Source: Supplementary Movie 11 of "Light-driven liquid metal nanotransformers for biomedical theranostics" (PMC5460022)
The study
The authors make nanocapsules of a gallium-indium liquid metal coated with crosslinked phospholipids, shine near-infrared laser light on them, and test possible biomedical uses in solution, cultured cells and mice.

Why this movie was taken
It is part of the tests of whether laser light on the nanocapsules can act on ion channels. The cells are ND7/23, a mouse neuroblastoma and rat neuron hybrid line known to overexpress TRPV1, a temperature-activated calcium-permeable channel. They were incubated with nanocapsules (200 µg/ml) for 24 h, washed, and loaded for 1 h with Fluo-8 (green, brighter when intracellular calcium rises). Single-panel fluorescence microscopy, GFP channel, ×20 objective, 20 °C, recorded before and during irradiation with a continuous 808 nm laser (133 mW, spot about 50 µm across). The spot and the laser-on moment are not marked in the frames supplied. Frame interval and total duration are not given; there is no printed clock or scale bar.

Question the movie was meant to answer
Does the Fluo-8 signal in these cells change with laser irradiation, and if so, when and where?

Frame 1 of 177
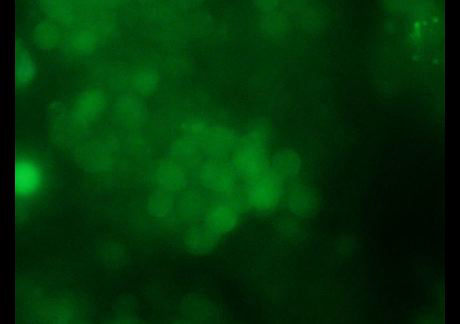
These ND7/23 cells appear to be near resting calcium, held low because pumps in the plasma membrane and endoplasmic reticulum keep cytosolic calcium around 100 nM, roughly ten-thousand-fold below the level usual outside. That gradient means even brief channel opening can raise Fluo-8 fluorescence. TRPV1, which these cells are reported to overexpress, is a cation channel that in other work opens above about 42 °C, so at 20 °C heat should leave it mostly shut. The experiment asks whether nanocapsules, taken up by or stuck to the cells over 24 h, can turn 808 nm light into enough local heat to open it. The capsules and channels themselves are not visible here.

The rounded cells sit in a piled-up central cluster with looser groups around it, and most show a dim, diffuse Fluo-8 signal, as expected for dye in quiet cytosol. Cells differ modestly, which probably reflects dye loading and overlap, since a single-wavelength dye does not give absolute calcium. One isolated cell at the field's edge is far brighter; it may be calcium-overloaded or damaged, or simply heavily loaded. Bright specks in a distant group are probably dye trapped in organelles or debris. One frame cannot show a response, so this serves as the provisional baseline.

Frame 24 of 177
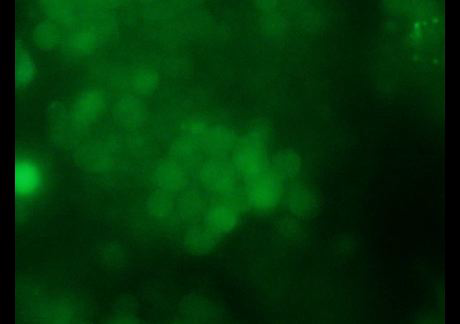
The ND7/23 cells hold steady calcium over this interval: Fluo-8 stays at about its starting level in the central cluster and the looser groups around it, with no cell flashing and no wave passing between neighbours. At this resolution, calcium leak and pump removal appear balanced, and there is no sign of TRPV1 opening or of spontaneous firing strong enough to drive calcium entry. Since the laser-on moment is unmarked, this is either still pre-irradiation baseline or irradiation too brief or weak to have produced a response yet; the first seems likelier, but the frames cannot decide.

The very bright isolated cell also stays bright, which argues against it having been caught in a brief calcium transient and fits sustained overload or heavy dye loading. The signal shows no obvious fading, so bleaching or dye leak should not hide a sizeable rise later.

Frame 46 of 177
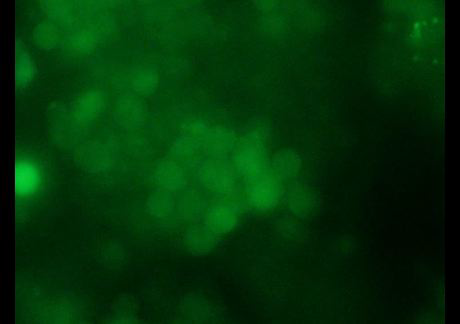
The ND7/23 cells still hold their calcium steady: through frame 46, neither the central cluster nor the looser group beside the very bright cell shows a Fluo-8 rise larger than the small frame-to-frame flicker. No cell brightens alone, and no patch of neighbours brightens together, which is the pattern I would expect if a spot only a few cells wide were heating enough capsules to open TRPV1.

The quiet stretch is now about a quarter of the movie, so spontaneous transients in these cells are either absent or too small or brief to register here. That makes a later localized rise easier to separate from the cells' own activity. It does not show that irradiated cells fail to respond, because the laser may still be off. The cells also keep their outlines and retain dye, so there is no visible sign of blebbing or membrane rupture.

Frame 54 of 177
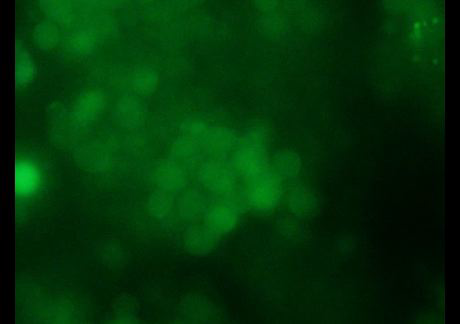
The ND7/23 cells are still holding calcium at rest. Fluo-8 in the central cluster and in the looser group beside it varies only within frame-to-frame flicker, with no rise confined to a patch of cells and none passing to neighbours. The cells show no sustained net calcium gain, so any TRPV1 opening is too slight for the dye to report here.

If the laser is already on, the local temperature has probably not reached the channel's range, since cells at 20 °C would need warming by roughly 20 °C or more. Heat spreads across tens of micrometres in milliseconds, so slow conduction within the spot would be a poor explanation for a long delay; gradual warming of the surrounding medium could still cause one. Continued baseline remains the simpler reading. The cells keep their rounded outlines and their dye, with no visible sign of membrane failure.

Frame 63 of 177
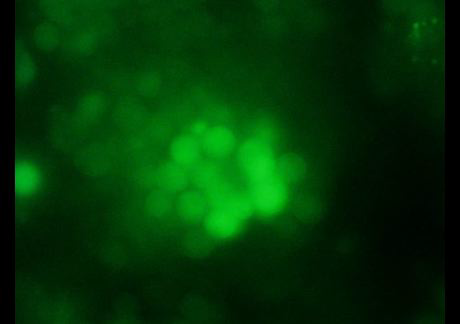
The laser has most likely come on just before frame 57: ND7/23 cells at the centre of the cluster brighten, probably as calcium rises, while Fluo-8 dims everywhere around them. At frame 57 a patch about two cells wide brightens around a dimmer core, and cells and haze around it lose about a quarter of their signal. The dimming is weaker toward the field's edge, where it deepens until about frame 63. An exposure or focus change would not be graded around one point, but warmed dye would: the related dye Fluo-4 loses brightness with heat (PMC9371657). In this study's movie of repeated laser pulses on the same cell line, the first response looks the same.

By frame 63 most of the cluster is far above rest, while distant groups have not risen. Capsule heating that opens TRPV1 is the leading explanation, with outer cells later because they are cooler or receive ATP or gap-junction signals. Store release, reactive oxygen or leaky membranes could also raise calcium, and HeLa cells warmed by only 11–12 °C gain calcium too (PMC10220034). Warming also tightens Fluo-4's calcium binding (PMC9371657), which could add some brightness without calcium entry.

Several cluster cells shift outward by up to a third of their diameter, perhaps from heat-driven flow or swelling. The core is probably dim because it is hottest.

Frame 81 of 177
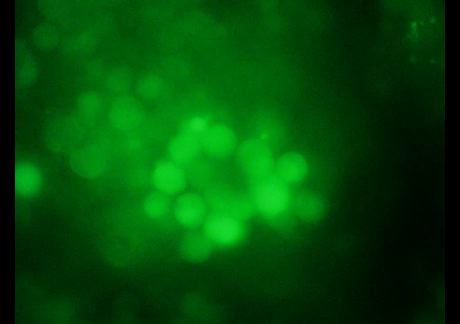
The calcium rise keeps recruiting ND7/23 cells outward while most first responders stay high. Fluo-8 climbs in the outer cells of the cluster, mostly by frame 72 on the side facing the looser group and more gradually on the opposite edge and below. From about frame 69, cells in the looser group also brighten modestly and stand out from the haze, so the response now probably reaches beyond a 50 µm spot.

Most early responders have levelled off without recovering, which suggests continued entry or release matching removal, or dye nearing saturation. The very bright isolated cell, whose dye probably responds little to calcium, serves as a rough thermometer: it lost about 13% of its light by frame 63 and then stopped dimming. Warming therefore seems to have largely settled before the looser group responded. The delay favours cooler cells accumulating calcium slowly or a diffusing signal such as ATP over slow warming of the medium, though added haze could hide further dimming.

The core dims slightly further, most simply because its dye is hot, though leakage remains possible; the rising haze could be leaked dye or out-of-focus light from responding cells. Cells of the cluster have moved outward, yet one cell of the looser group has moved toward them, so flow or a focus shift fits better than swelling alone.

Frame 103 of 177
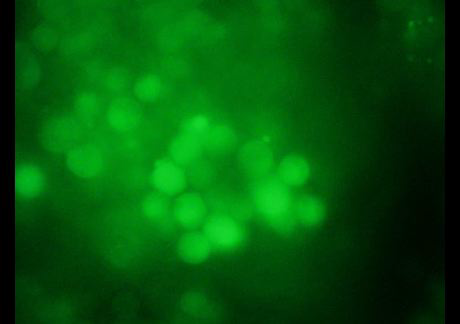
The ND7/23 cells now diverge: calcium keeps rising at the periphery while some early responders near the core lose Fluo-8 signal. The late outer cells on the lower and far edges of the cluster brighten steadily, as do several in the looser group and, more weakly, a separate cell below. This slow recruitment well beyond the cluster, after warming seemed to settle, suits slow calcium accumulation in cooler cells or a diffusing signal such as ATP better than direct heating within a 50 µm spot.

Two cells bordering the core fade, one gradually and the other mostly after frame 96, so the earlier plateau no longer describes all first responders. They could be pumping calcium out as TRPV1 desensitises, or losing dye through damaged membranes; bleaching or heat-dimmed dye beside the hot core could contribute. The core's own dimming does not decide between these, since hot dye would dim there too. A small bulge on one bright bordering cell may be a bleb, consistent with calcium or heat stress weakening membrane–cortex attachment, though an overlapping fragment is possible. Most other bordering cells stay bright.

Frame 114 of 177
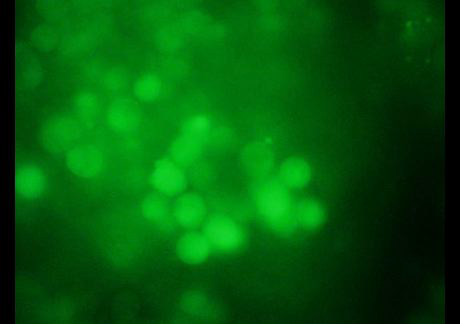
The cluster now divides into ND7/23 cells that hold high calcium and cells beside the core that lose their Fluo-8 signal. One cell on the core's upper border keeps fading, slightly by frame 109 and faster from 110, until it barely stands out from the haze at 114, while the brighter cells touching it hold. That contrast argues against bleaching or a focus change across the field. A cell that had simply pumped calcium out could also sink to a dim level, but near-disappearance next to the fading core makes dye escape through a heat- or calcium-damaged membrane the likelier guess; no rupture or burst of dye is visible.

Outer cells and the looser group mostly stay raised with little further gain, so outward recruitment has slowed. Their sustained signal suggests continuing calcium entry, weak removal or dye near saturation. The small bulge on the bright bordering cell persists, still compatible with a bleb, and that cell retains its dye.

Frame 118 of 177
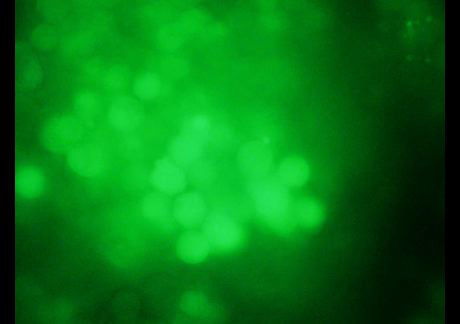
The laser has most likely gone off by frame 116, and cooling gives back Fluo-8 light that heat had been suppressing. Between frames 114 and 116 the core brightens by about 60%, the haze around it by roughly 30–40%, and the field's outer part by about 16%; the brightest cells gain less on this recording, which is near its upper limit. This graded jump mirrors the dimming seen around the cluster at frame 57, and the very bright isolated cell takes part with about 9%. In this study's movie of repeated laser pulses on the same cell line, the core refills and dims again over several cycles, which a single spill of dye or a membrane rupture could not do.

Calcium therefore need not have jumped, although a real gain on cooling cannot be excluded. The refilled core now exceeds its brightest level under the laser, so many core cells probably still hold dye and raised calcium, with out-of-focus light adding to this. The faded border cell stays hard to tell from the glow, so calcium clearance or dye loss remains possible there.

Cells keep their outlines and nearly their places, moving by about a twentieth of a diameter in mixed directions, so their earlier outward shift is not undone.

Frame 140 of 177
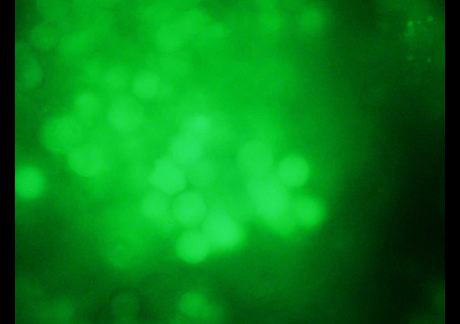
The ND7/23 cells keep a high Fluo-8 signal after the laser has probably stopped: it stays raised in the cluster, and no cell clearly returns toward rest. With heating over, TRPV1 should close quickly and pumps should lower calcium, so the missing recovery could point to damaged membranes or impaired removal. It could also be early: in rat sensory neurons, calcium transients outlast a laser heat pulse by 10 s to 10 min (PMC9393153), and the time scale here is unknown. Dye near saturation could hide a partial fall.

Away from the cluster the signal still creeps up, by about 10–14% in the outer field since frame 118, while the core changes by only about 2%, and outlines in the looser group lose contrast. Remaining cooling, raised calcium in out-of-focus cells or slow dye leakage could each do this. A separate cell well beyond the cluster also emerges from the haze from about frame 131 and keeps gaining. It may be a late calcium responder; if so, a diffusing signal such as ATP or delayed damage fits better than direct heating, although a small focus change is possible. Cells around the core now hold position, and their rounded outlines persist without visible bursting.

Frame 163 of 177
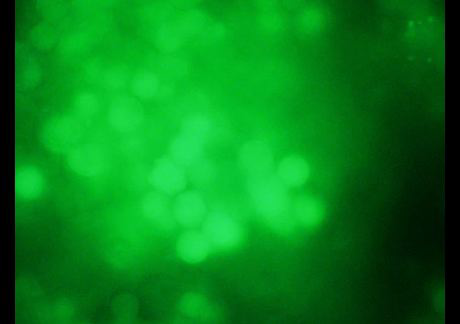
The ND7/23 cells of the cluster remain in their high-signal plateau, while a faint response still creeps outward. Fluo-8 shows no clear recovery in the cluster or looser group; the core and its upper border dim by only about 2%, which could be slight calcium removal, bleaching or a small focus change. The separate cell well beyond the cluster gains a little more, mostly by about frame 155, and another cell at the field's far edge brightens slowly over its surroundings. Recruitment has therefore slowed but not stopped. Because the light is probably already off, these late gains suit a spreading signal or delayed damage better than direct heating.

The haze is steady near the cluster and still rises slightly toward the field's edges. Slow leakage balanced by dilution, or raised calcium in out-of-focus cells, could both explain it.

The bulged border cell keeps an uneven outline and its dye, still compatible with a stable bleb. Without a visible decline, continued calcium entry, impaired pumping and saturated dye remain indistinguishable; saturation could also hide partial recovery. The plateau alone cannot show that TRPV1 is still open.

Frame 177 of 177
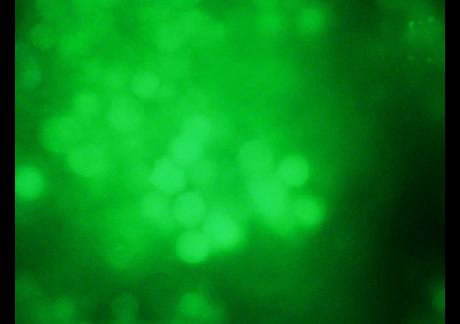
The ND7/23 cells end the movie without visible recovery: Fluo-8 stays raised in the cluster and looser group through frame 177, with only about a 1% decline at the centre. The cell at the field's far edge keeps brightening, and the outermost haze still rises by about 3%, so the response has not quite stopped spreading. The uppermost border cell hardly changes, so a small focus change explains its earlier dimming at least as well as dye loss. Cells keep their rounded outlines, but dye retention alone does not show that they remain healthy.

Over the whole movie, a heat-like dimming around the cluster and a local Fluo-8 rise start together at frame 57, outer cells and the looser group follow, and a graded brightening near frame 116 marks probable laser-off. That sequence fits capsule heating that opens TRPV1, with slow accumulation or cell-to-cell signals recruiting neighbours. HeLa cells in a companion movie also brighten around a dim core that later refills, so the pattern alone does not identify TRPV1. The lasting elevation leaves membrane damage or impaired calcium removal equally open. Testing TRPV1's role would need a channel blocker and calcium-free medium, while irradiated cells without capsules would test whether capsules are required.

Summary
ND7/23 cells keep cytosolic calcium low by pumping it out. The experiment tests whether laser-heated nanocapsules can open TRPV1, a heat-gated channel, and let calcium in. Fluo-8 stays near baseline through frame 56. At frame 57 it rises in a patch about two cells wide around a dimmer core, while the surroundings dim by about a quarter, as warmed dye would. By frame 63 most of the cluster is bright. Outer cells follow by about frame 72, and the looser group brightens from about frame 69. Several cluster cells shift outward. By frame 103 many peripheral cells are bright, while some cells beside the core fade, one almost vanishing by frame 114. At frame 116 the core refills and the whole field brightens in a graded way, most likely because the laser is off and the dye cools. Signal stays high to frame 177 without visible recovery. Capsule heating that opens TRPV1 fits the local onset, but store release, reactive oxygen or leaky membranes could also raise calcium.

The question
Largely answered for when and where, not for how. Fluo-8 is steady through frame 56, rises in the central cluster at frame 57, then spreads outward (frames 63–114). The laser is not marked, but two graded steps centred on the same core, dimming of the surroundings at frame 57 and brightening at frame 116, make these the likely laser-on and laser-off moments. The same steps recur over several cycles in this study's movie of repeated laser pulses. The jump at frame 116 is therefore probably mostly cooling dye, not a second calcium rise, and Fluo-8 under the laser understates the signal in hot regions. Haze after frame 116 makes single-cell calcium hard to judge. The movie has no capsule-free, laser-only or channel-blocked comparison, and HeLa cells show a similar pattern in a companion movie, so it cannot show that capsules or TRPV1 are required.

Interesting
1. Cells well outside the cluster respond late. The looser group joins from about frame 69, after heat-related dimming seemed to settle near frame 63. A distant cell rises mostly between frames 128 and 145 and one at the field's edge is still rising at 177, both after probable laser-off. Slow calcium accumulation, ATP or delayed damage could explain this better than direct heating. I am fairly sure of the looser group's delay, less so for the distant cells, where focus may contribute. Apyrase, gap-junction blockers and temperature mapping would separate these.

2. Cells beside the core fade while touching neighbours stay bright (frames 96–114), perhaps losing dye through damaged membranes. Confidence is moderate to low; calcium clearance or heat-dimmed dye remain possible, and the core itself refilled on cooling. Propidium iodide and a calcium-insensitive dye would test this.

3. Signal persists to frame 177 after probable laser-off at frame 116, so the cells had not visibly recovered calcium. Confidence in the laser timing is fairly high, but in injury low, because the time scale is unknown and dye may be near saturation. Marked laser timing, longer recording and a lower-affinity ratiometric dye would help.

